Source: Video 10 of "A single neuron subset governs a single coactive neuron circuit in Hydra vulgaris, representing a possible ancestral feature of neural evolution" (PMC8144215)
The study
The authors make transgenic Hydra vulgaris (strain AEP) that express the calcium indicator GCaMP6s in neurons expressing the neuropeptide gene Hym-176 or one of its paralogs. They film whole living polyps to relate the activity of each neuron subset to movement.

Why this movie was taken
It shows two neuron subsets in one animal, without drug treatment. The polyp is a double transgenic, Hym-176B::GCaMP x Hym-176C::GCaMP. Hym-176B labels neurons of the body column; Hym-176C labels neurons of the peduncle (foot). Both carry the same type of indicator, so the subsets are told apart by position, not colour. Single greyscale panel; brighter spots mean higher calcium. Animals were held between two glass slides with a 0.1 mm spacer under a fluorescence dissecting microscope. Recording is stated as 30 ms per frame and playback as real time; no clock or scale bar is visible in the frames supplied.

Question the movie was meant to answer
When do the labelled neurons of the body and of the foot become active relative to each other, and how does the length of each region change?

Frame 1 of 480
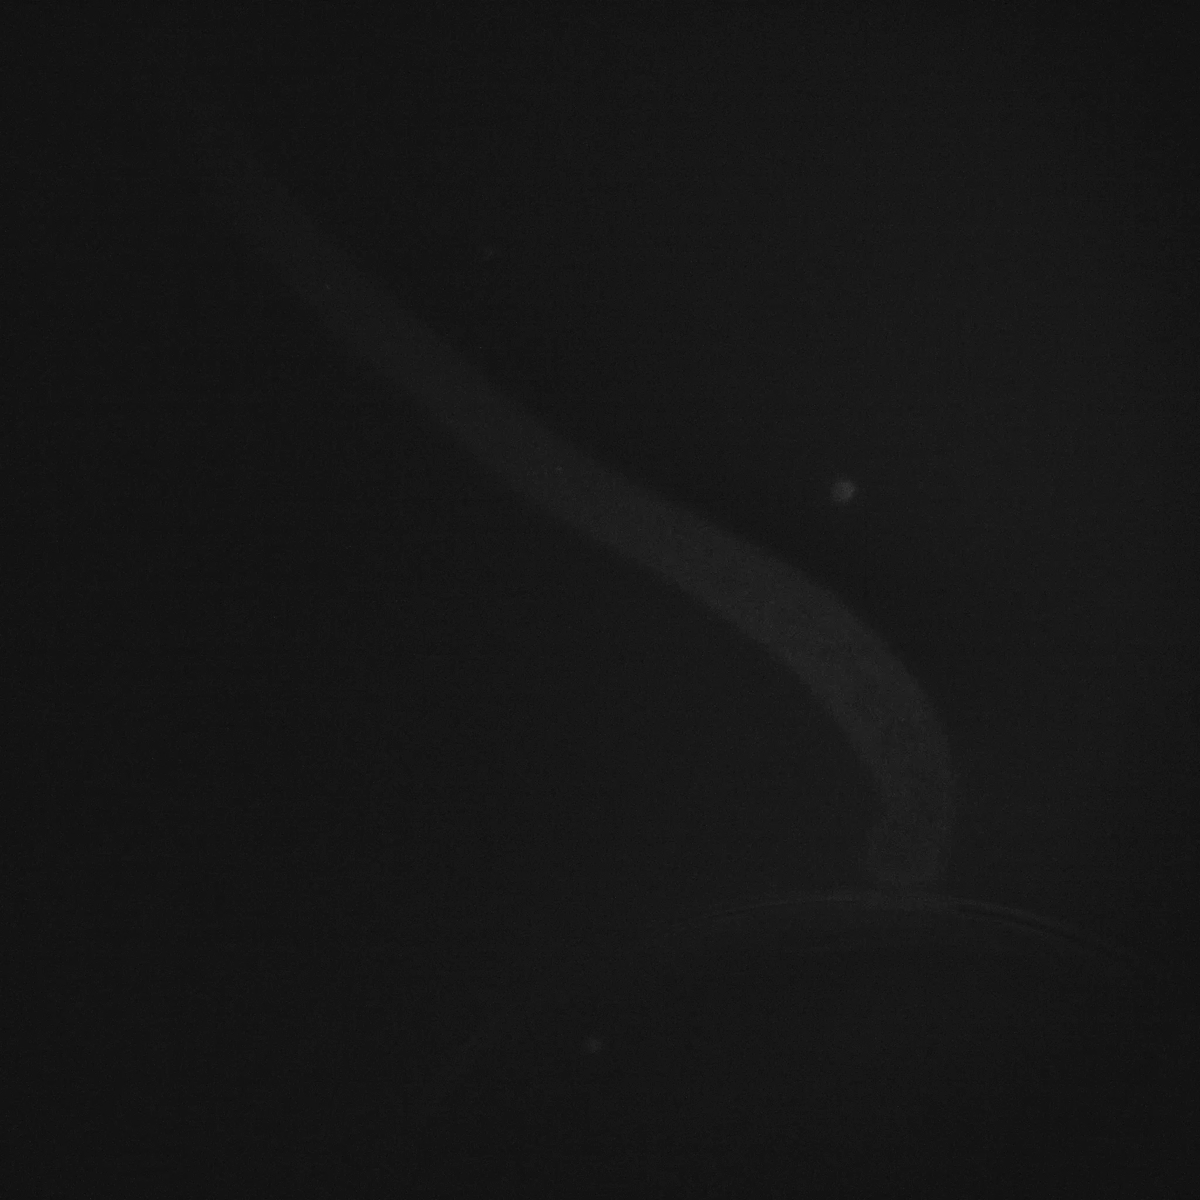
The Hydra polyp is extended and its labelled neurons are quiet: the column is a long, slender, gently curved tube with only faint, diffuse fluorescence and no clear array of bright cell bodies along it. GCaMP6s is dim when calcium is low, so this is the resting baseline, although weakly active cells could go undetected at this exposure.

The body wall is two epithelial layers around a fluid-filled gut. Ectodermal cells carry mostly longitudinal muscle processes that shorten the column, while endodermal cells carry circular ones that narrow and lengthen it, working against the enclosed fluid. A diffuse nerve net without a brain coordinates them. In other work, neurons of the contraction-burst circuit fire synchronously as the animal shortens, and Hym-176 peptide makes the ectodermal muscle contract, particularly in the peduncle.

Here Hym-176B neurons report from the body column and Hym-176C neurons from the peduncle, so the test is whether the two subsets fire together or in sequence, and whether each region shortens with its own neurons. The long shape suggests that longitudinal muscle is relaxed. With the subsets silent and no tentacles resolved, I cannot yet assign the foot end with confidence; activity should help map the two regions.

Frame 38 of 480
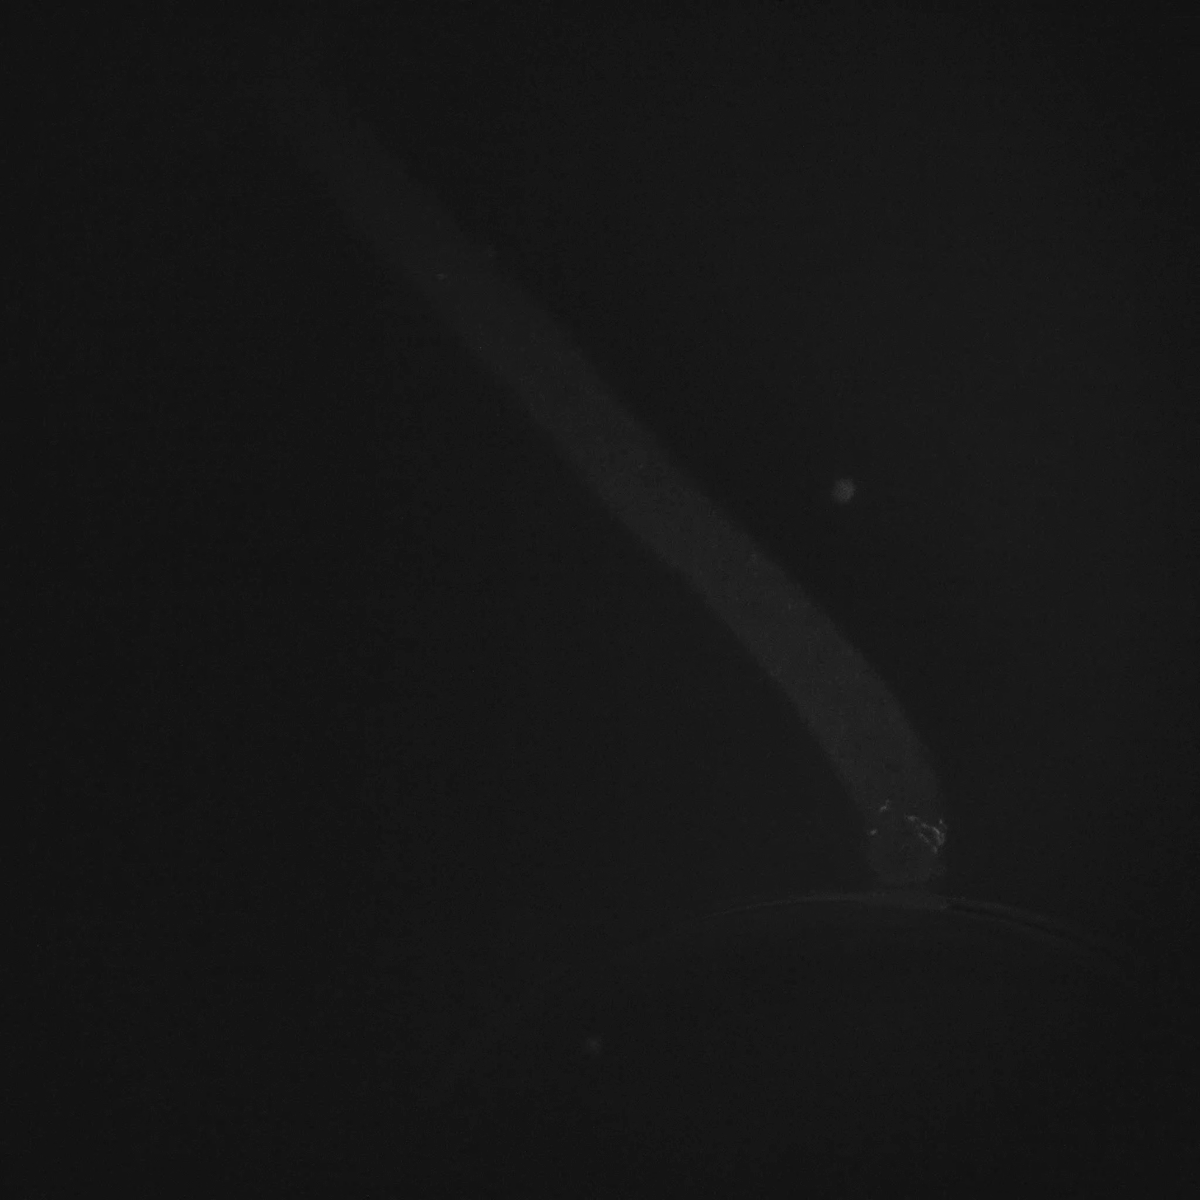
The peduncle neurons switch on and the polyp begins to shorten almost at once, while no body-column burst is detectable. Within about 0.2 s a cluster of cells near the attached end rises from baseline, reaches a plateau by about 0.4 s and stays bright to the end of this roughly 1.1 s interval. These are most likely Hym-176C neurons, which would make this the foot end, with the basal disc as the dark tip beyond them. The cells light up within the same short window, so a shared or rapidly spreading drive is likely. Their sustained signal could reflect repeated spikes or simply slow GCaMP6s decay.

Just after the rise begins, a faint spot in the upper column starts to move toward the foot. By the end the column between them is about 10% shorter along its axis, with most of this in the first 0.8 s. The column straightens its bend near the foot meanwhile, so bending cannot explain the loss, and longitudinal muscle is probably pulling. The uppermost foot cells on both flanks also come about 10% closer to the base while those between them stay put, which could be slight peduncle shortening or tilting.

The column wall shows no array of active cells, so Hym-176B neurons look silent, but its upper part is too dim to exclude weak activity.

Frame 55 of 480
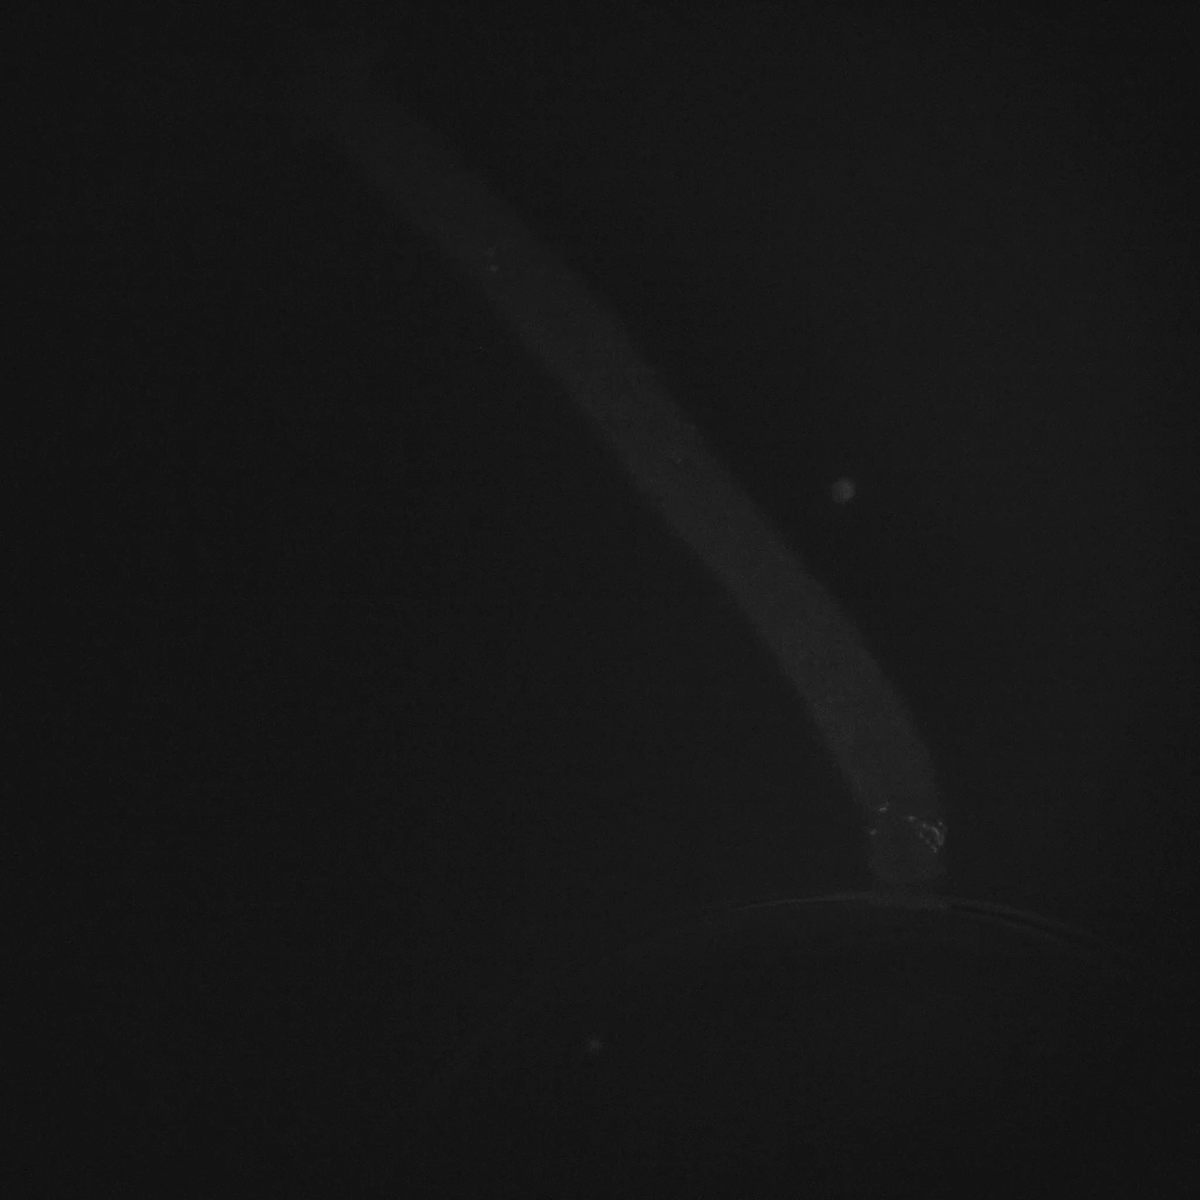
The peduncle neurons stay active while the body-column neurons still show no recruitment, so over this roughly 0.5 s the foot subset continues to lead. The same Hym-176C cells remain visible in the same places, with their signal level or slightly weaker. That fits calcium lingering or being topped up by low-rate firing, because slow GCaMP6s decay hides individual spikes. No front of activity spreads from them up the column.

The polyp pivots smoothly about its attached foot, swinging its column by a few degrees. A small spot carried with the upper body wall moves mostly sideways but also comes about 3% closer to the foot. The column is nearly straight here and shortens by the same amount along its axis, so true body shortening continues, more slowly than at the first rise of the foot neurons. The peduncle shows no further clear length change. Probably longitudinal muscle pulls unevenly around the peduncle or lower column, tilting the body as it shortens. Passive recoil or drift of the free body could add to the swing, and the timing does not establish that the lit neurons cause either movement.

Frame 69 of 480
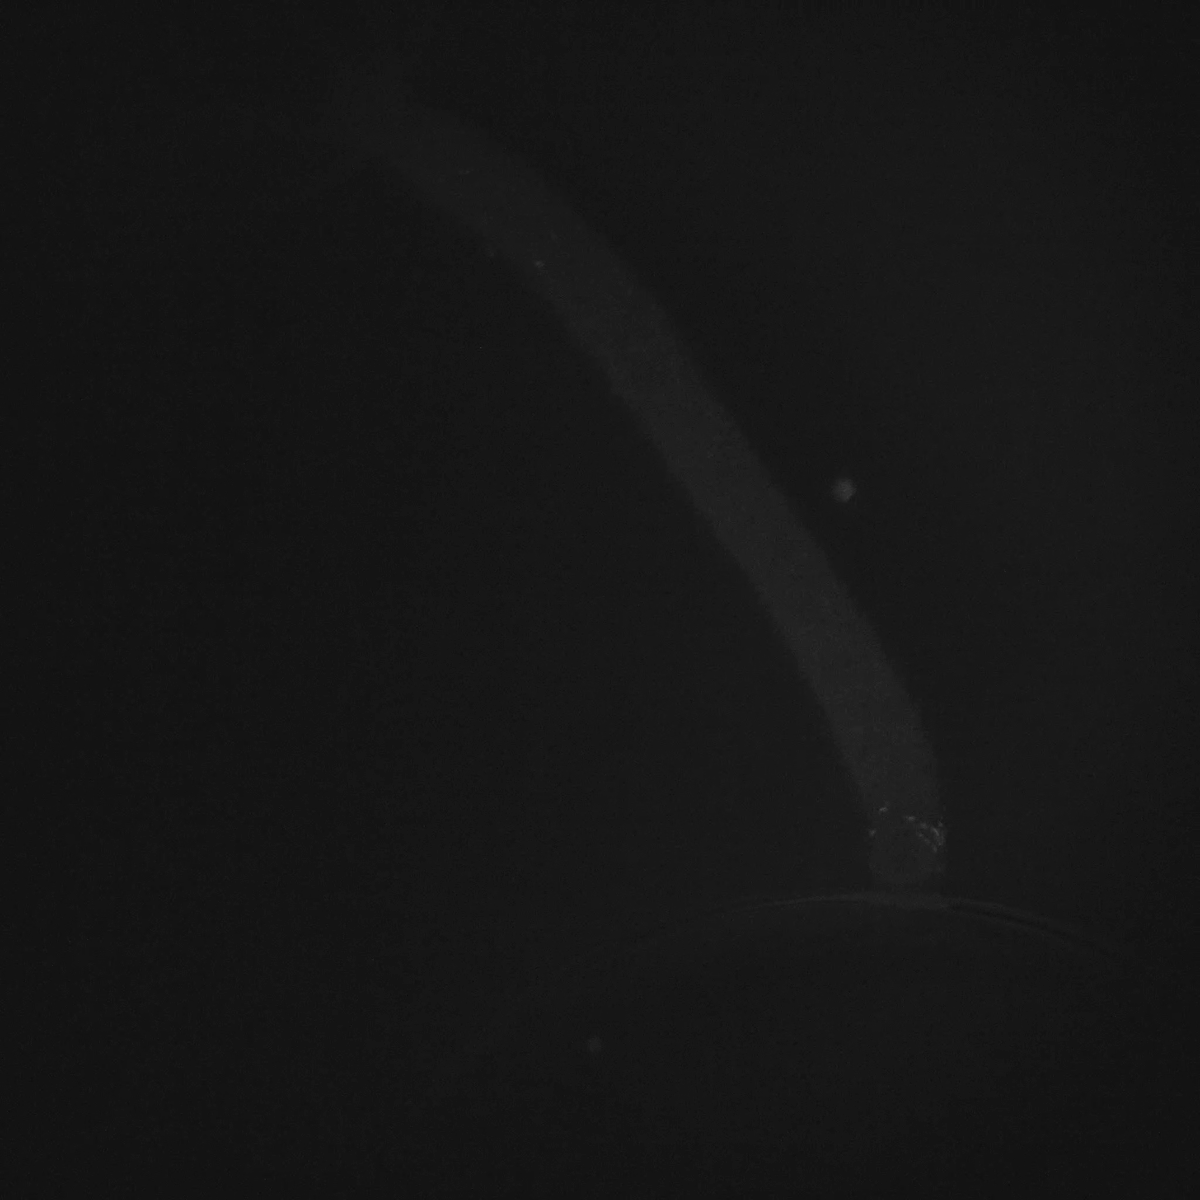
The peduncle neurons begin to lose their calcium signal over this roughly 0.4 s while the body-column subset remains unrecruited. The same Hym-176C cells stay lit but dim by about a tenth, and no new group joins them. This favours clearing calcium, perhaps with low-rate firing, over a fresh synchronous burst, though GCaMP6s would blur closely spaced spikes. The few faint points in the upper wall are too sparse and weak to count as Hym-176B activation.

The column keeps swinging the same way, by about another 3°, and now bows more strongly toward its free end, which trails the middle. Lagging of a soft tube against fluid drag would produce this shape, as would uneven longitudinal muscle tension along one side. The upper-body spot comes another 3% or so closer to the foot, and the column shortens by nearly as much along its axis below that spot, so the body is still shortening slowly. The peduncle keeps its length over this interval.

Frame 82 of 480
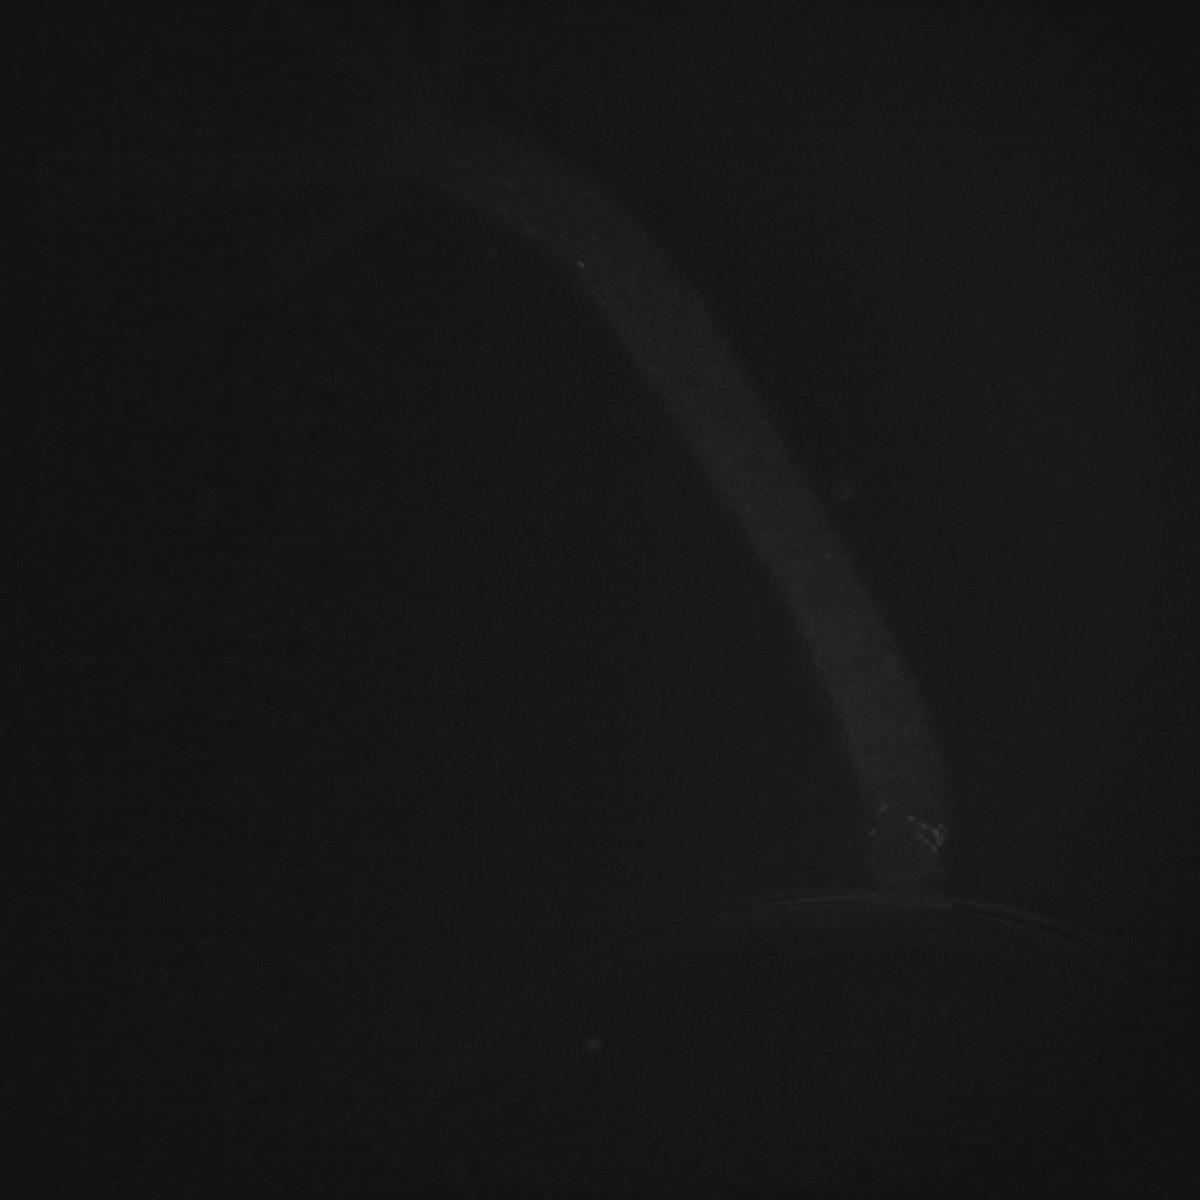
The peduncle Hym-176C neurons keep losing calcium signal for another roughly 0.4 s, and the Hym-176B subset in the column still has not been recruited. The same foot cells stay lit but are by now roughly a quarter dimmer than at their peak, without a new rise or any new neighbours, so calcium is most likely clearing after the early firing. Faint strands now spread from the free end and are probably tentacles, which supports calling the attached end the foot.

The column swings about another 3° and hooks more sharply below the head. The upper-body spot again comes about 3% closer to the foot, making roughly 8–9% over the last three intervals. The hook lies mainly above that spot, and the column below it shortens along its axis by the same amount, so this is slow body shortening and not an effect of curvature. Low tension in ectodermal longitudinal muscle, perhaps stronger along one side, could both bend and shorten the column without a synchronous Hym-176B burst. The peduncle shows no clear contraction in this interval.

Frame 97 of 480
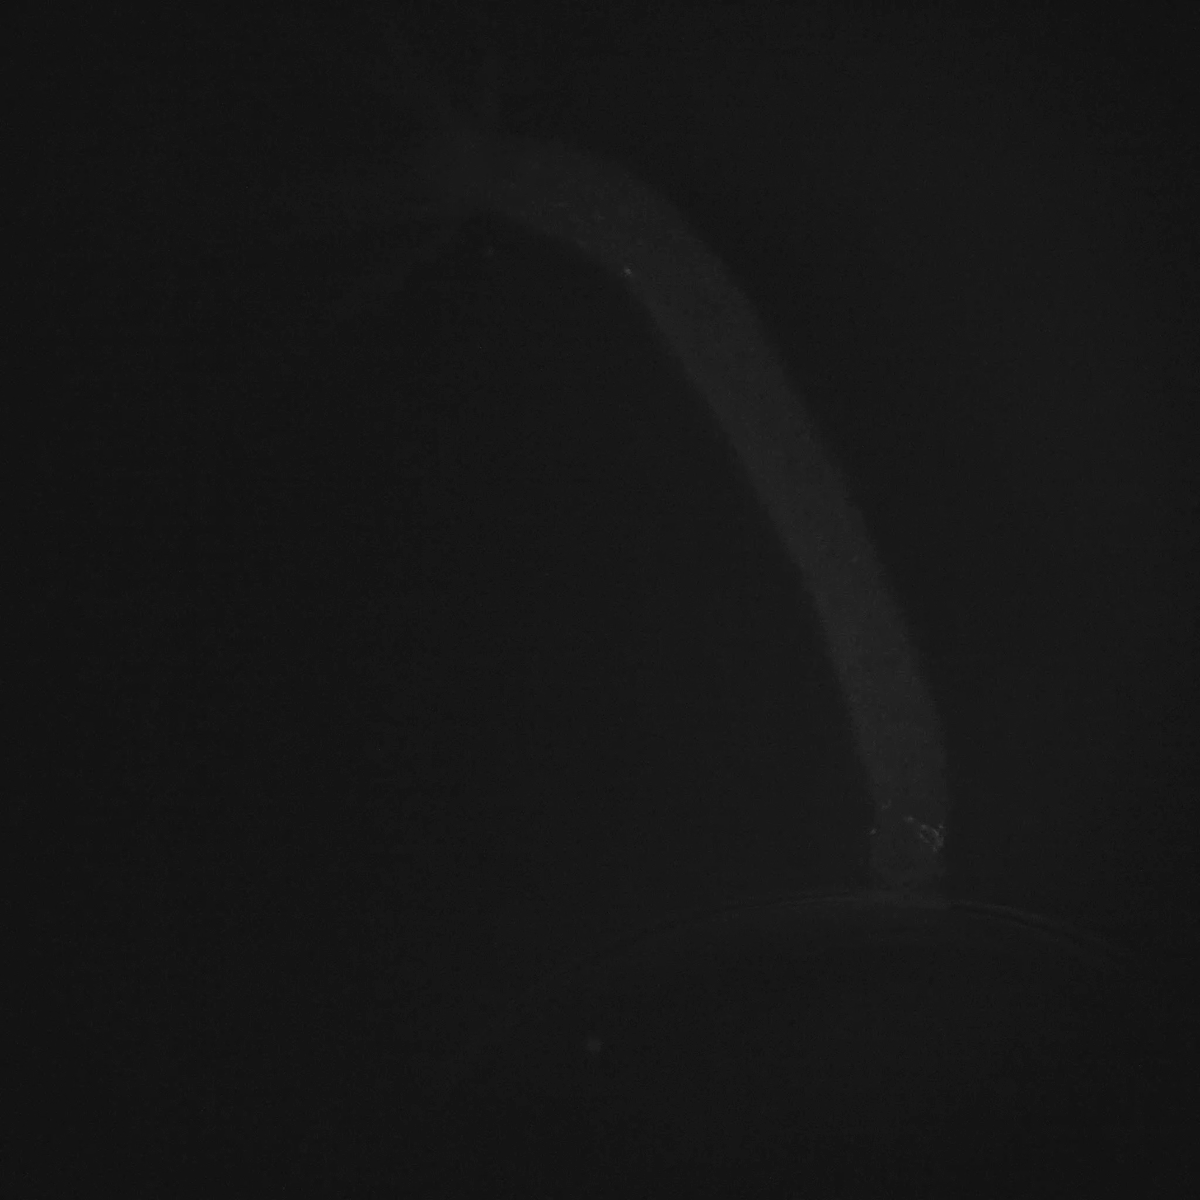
The polyp keeps shortening slowly while its peduncle Hym-176C neurons fade slightly, and the Hym-176B neurons of the column remain unrecruited. Over this roughly 0.45 s the brightest foot cells on one flank persist, while those at the upper edge of the cluster become harder to see. With no fresh rise, calcium clearing after earlier firing now looks more likely than continued strong drive, although cells turning out of view could also dim.

The column swings about another 3°, and the upper-body spot comes about 4% closer to the foot, roughly 13% in all over 1.8 s. Along the concave flank the wall between them also seems slightly shorter, so bending of a fixed-length tube is probably not the whole explanation. Longitudinal muscle on that flank may be pulling harder, driven by unlabelled neurons, conduction between epithelial cells or residual tension. The sparse faint points near the head do not amount to a synchronous Hym-176B burst, and the peduncle shows no clear contraction.

